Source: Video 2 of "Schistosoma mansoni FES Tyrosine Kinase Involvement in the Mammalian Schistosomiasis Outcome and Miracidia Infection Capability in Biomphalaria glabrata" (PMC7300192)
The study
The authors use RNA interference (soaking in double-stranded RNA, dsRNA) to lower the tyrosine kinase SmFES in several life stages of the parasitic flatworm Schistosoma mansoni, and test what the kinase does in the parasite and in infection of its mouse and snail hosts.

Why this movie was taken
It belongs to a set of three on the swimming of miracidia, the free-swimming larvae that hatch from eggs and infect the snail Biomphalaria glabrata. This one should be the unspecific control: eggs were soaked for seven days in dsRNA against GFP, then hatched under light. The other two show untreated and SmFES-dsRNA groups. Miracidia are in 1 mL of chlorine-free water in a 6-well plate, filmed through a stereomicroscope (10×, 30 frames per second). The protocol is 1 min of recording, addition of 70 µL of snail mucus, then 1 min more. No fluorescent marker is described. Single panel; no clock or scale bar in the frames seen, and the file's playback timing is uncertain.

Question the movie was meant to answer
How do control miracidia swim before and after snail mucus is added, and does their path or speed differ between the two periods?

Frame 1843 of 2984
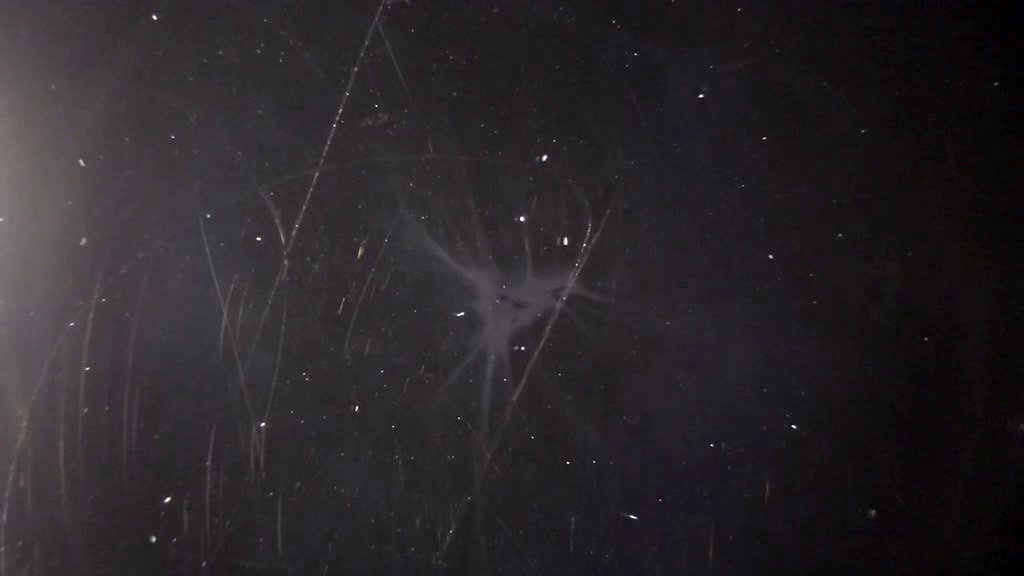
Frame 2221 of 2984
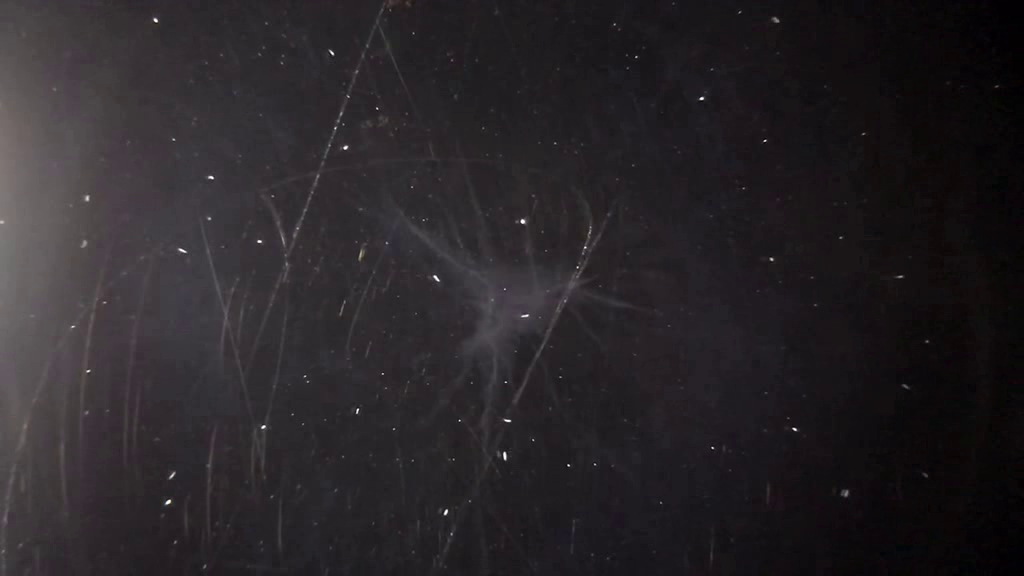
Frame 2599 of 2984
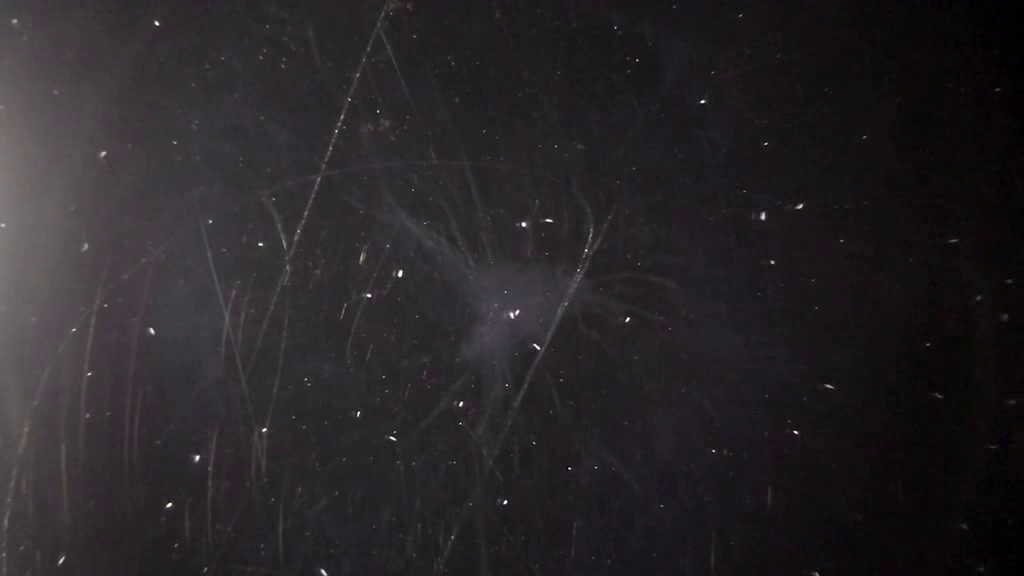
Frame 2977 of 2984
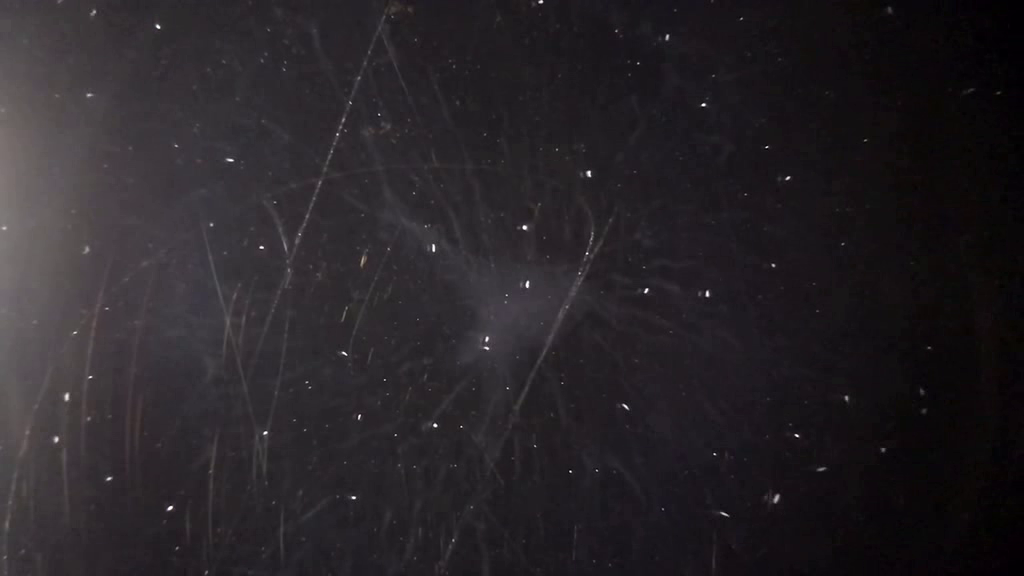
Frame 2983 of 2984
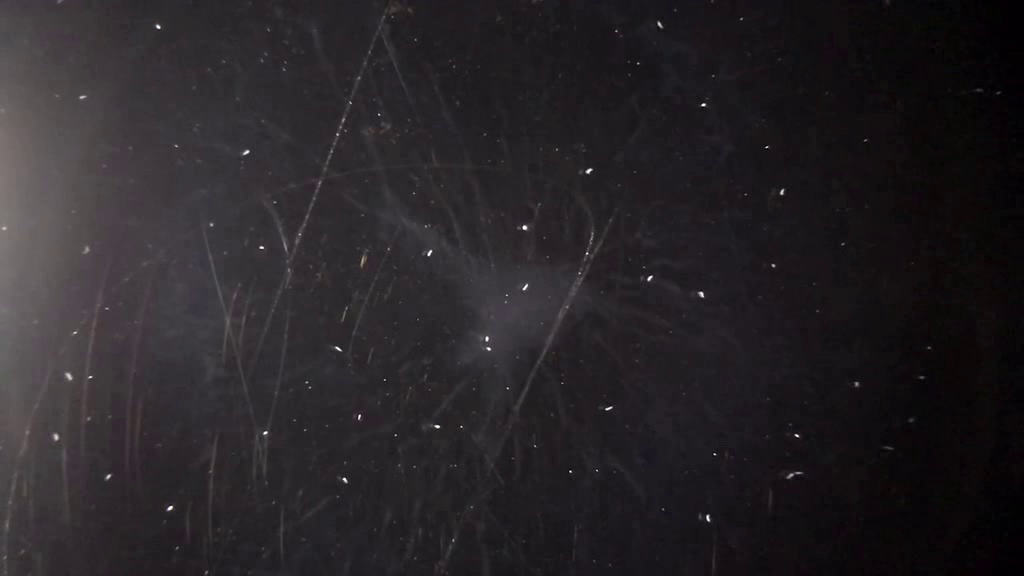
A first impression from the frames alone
One larva makes a very slow, nearly straight approach of about twenty body lengths that ends at the mucus. Linking the sheets at 2045, 2131, 2216, 2221, 2301, 2386, 2471, 2557, 2599, 2642, 2727 and 2812 gives what looks like a single body. It enters from the lower edge and advances at a fairly constant rate, well under a tenth of normal swimming pace, along an almost straight line to the lower lobe, where it stays. The earlier notes saw only the late part of this path. Its axis tips from side to side as it goes, and fine points beside its path do not move, although those may be stuck to the plastic. This does not fit the usual account, in which larvae near host cues slow down and loop. It is a third mode: very slow, persistent and aimed at the source. Possible causes are directed steering at low speed, a weak or mucus-coated larva, or slow inflow carrying a barely active larva. Identity between sheets is inferred from position and the constant rate.

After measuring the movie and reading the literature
One slow larva corkscrews to the mucus edge
One schistosome larva really does creep almost straight to the edge of the snail mucus at about 6% of normal speed, swimming under its own power in a slow corkscrew, but its final position is predicted by simply holding its first heading, and only 1 of the 4 slow corkscrew swimmers followed after mucus kept its course within the mucus for most of its approach.

Two tests come first because they limit the claim. This larva's earlier history cannot be recovered, since it enters from outside the field, and in its own movie no slow corkscrew swimmer was found before mucus (0 of 58 slow windows on 11 tracks). The cause of its slowness is therefore untested.

What is seen is clear. The first reader linked one body through still frames; tracking every decoded frame confirms it from frame 1996 to about 2791. It moves at 0.29 pixels per frame, against medians of 4.72 for moving larvae before mucus and 1.65 after. At the lobe it touches another larva and then appears to creep on more slowly rather than stop.

Its rocking is the informative part. The axis swings every 96 frames and the path wobbles with it; direction of travel follows body direction without delay, r = 0.96. A self-propelled larva rolling along a helix does this; a carried body does not. The mucus is steady to half a pixel per 200 frames. Bright points beside the path are still but may be stuck.

Was it aimed? Its course lies along the left edge of the mucus from entry and the error does not shrink. Holding the heading and speed of frames 2016-2303 predicts its position almost 400 frames later to within about 4 pixels. Steering is not needed.

Across the movies, five bodies show slow helical swimming: two in the main movie and three in movie 3. For one of the main-movie pair this rests on periodicity only. In movie 3, two bodies do it before any mucus, so mucus is not required. Of four followed after mucus, one, the reported larva, kept its course at or within the mucus for most of its approach; the others were 18-29 degrees off, or passed or left. One result points the other way: a movie-3 larva followed through mucus addition turned about 45 degrees, lowering its error from about 50 to 18-29 degrees. Steering or pipette stirring could explain that. Movie 1 gave 0 of 26 windows, at smaller magnification.

The simplest account is a weak larva using a slow rolling gait whose heading happened to cross the mucus (inferred). Directed steering is possible but has little support.

The source paper reports attraction, circling and a mean speed drop, with no slow class. The nearest paper opened describes slow, near-linear miracidia and leaves a slight wave open; drug-slowed miracidia are also known. What remains is a resolved slow helix in a few larvae, a modest detail of known ciliary swimming.

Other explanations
1) Directed low-speed steering to mucus, about 10%. For: this course follows the mucus edge; movie-3 body A turned about 45 deg nearer to the mucus direction after addition. Against: fixed-heading extrapolation already predicts this larva's position, no shrinking error, and three of four slow swimmers are not well aimed.
2) Inflow carrying a passive or barely active body, under 3%. Against: axis/course r 0.96, steady mucus, still neighbours. Bright bodies that drift at about 0.1 px/frame before mucus in the main movie give 0 of 58 helical windows. Neighbours may be stuck, and no free tracer at its depth was available.
3) Mucus-slowed or mucus-coated larva, about 7%. For: no slow helix before mucus in the main movie; it slows on a strand and at the lobe. Against: the gait exists without mucus in movie 3.
4) Mistaken identity: excluded to about 2791; afterwards by position and period.
5) Field drift: excluded.

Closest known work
Nearest: PMC4931419 (opened in passages): S. mansoni miracidia swim almost linearly at a mean of 225 um/s; the authors call this distinct from helical motion and leave the slight wave in some tracks open. What is left as new: a directly resolved slow helix with axis/course coupling, and one such path ending at mucus.
PMC3040701 (opened in passages): p38 MAPK activation lowers miracidial speed by 55-99%; drug-induced, no path geometry in the passages read.
PMC12704881 (opened in part): snail cues raise heading variance and lower directional persistence (chemoklinokinesis); mentions chemotaxis for S. japonicum. No slow straight approach in the parts read.
PMC6358113 (opened in passages): mucus and P12 lower speed and raise turning; the creeper has the low speed without the turning.
PMC7369018 (opened in passages): choice-chamber attraction of bird schistosome miracidia; no creeping path.
PMC8531007, PMC8187229, PMC4557273 (abstracts only): helical swimming in ciliates and models, and helical steering in sperm.

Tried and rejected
Body swaps (rejected to 2791). Field drift. Inflow (a 'moving dot' was a linking swap). Wobble as noise; null for the helix search expected 0 passes in every movie and period. Creeping as requiring mucus (rejected by movie 3, but not within the main movie). Heading correction (not found for this larva). Results that did not fit: the main-movie body from the top edge has a fast wobble (period 20-24 frames, pitch near 9 px) but no axis/course coupling at 5-frame sampling (mean angle 52 deg, r 0.03), so its class membership rests on periodicity alone; movie-3 segment 1099-1507 had r 0.75 at zero lag, null maximum 0.54; a slow pre-mucus body in the main movie (784,543) failed the helix criterion. Heading of movie-3 pre-mucus body B was not obtained. No speed-to-roll law is claimed, as pitch varies about 9-36 px in most. Figure 8A's scale bar implies implausible sizes, so no absolute speed is given. A check returned nothing and was replaced by a check.

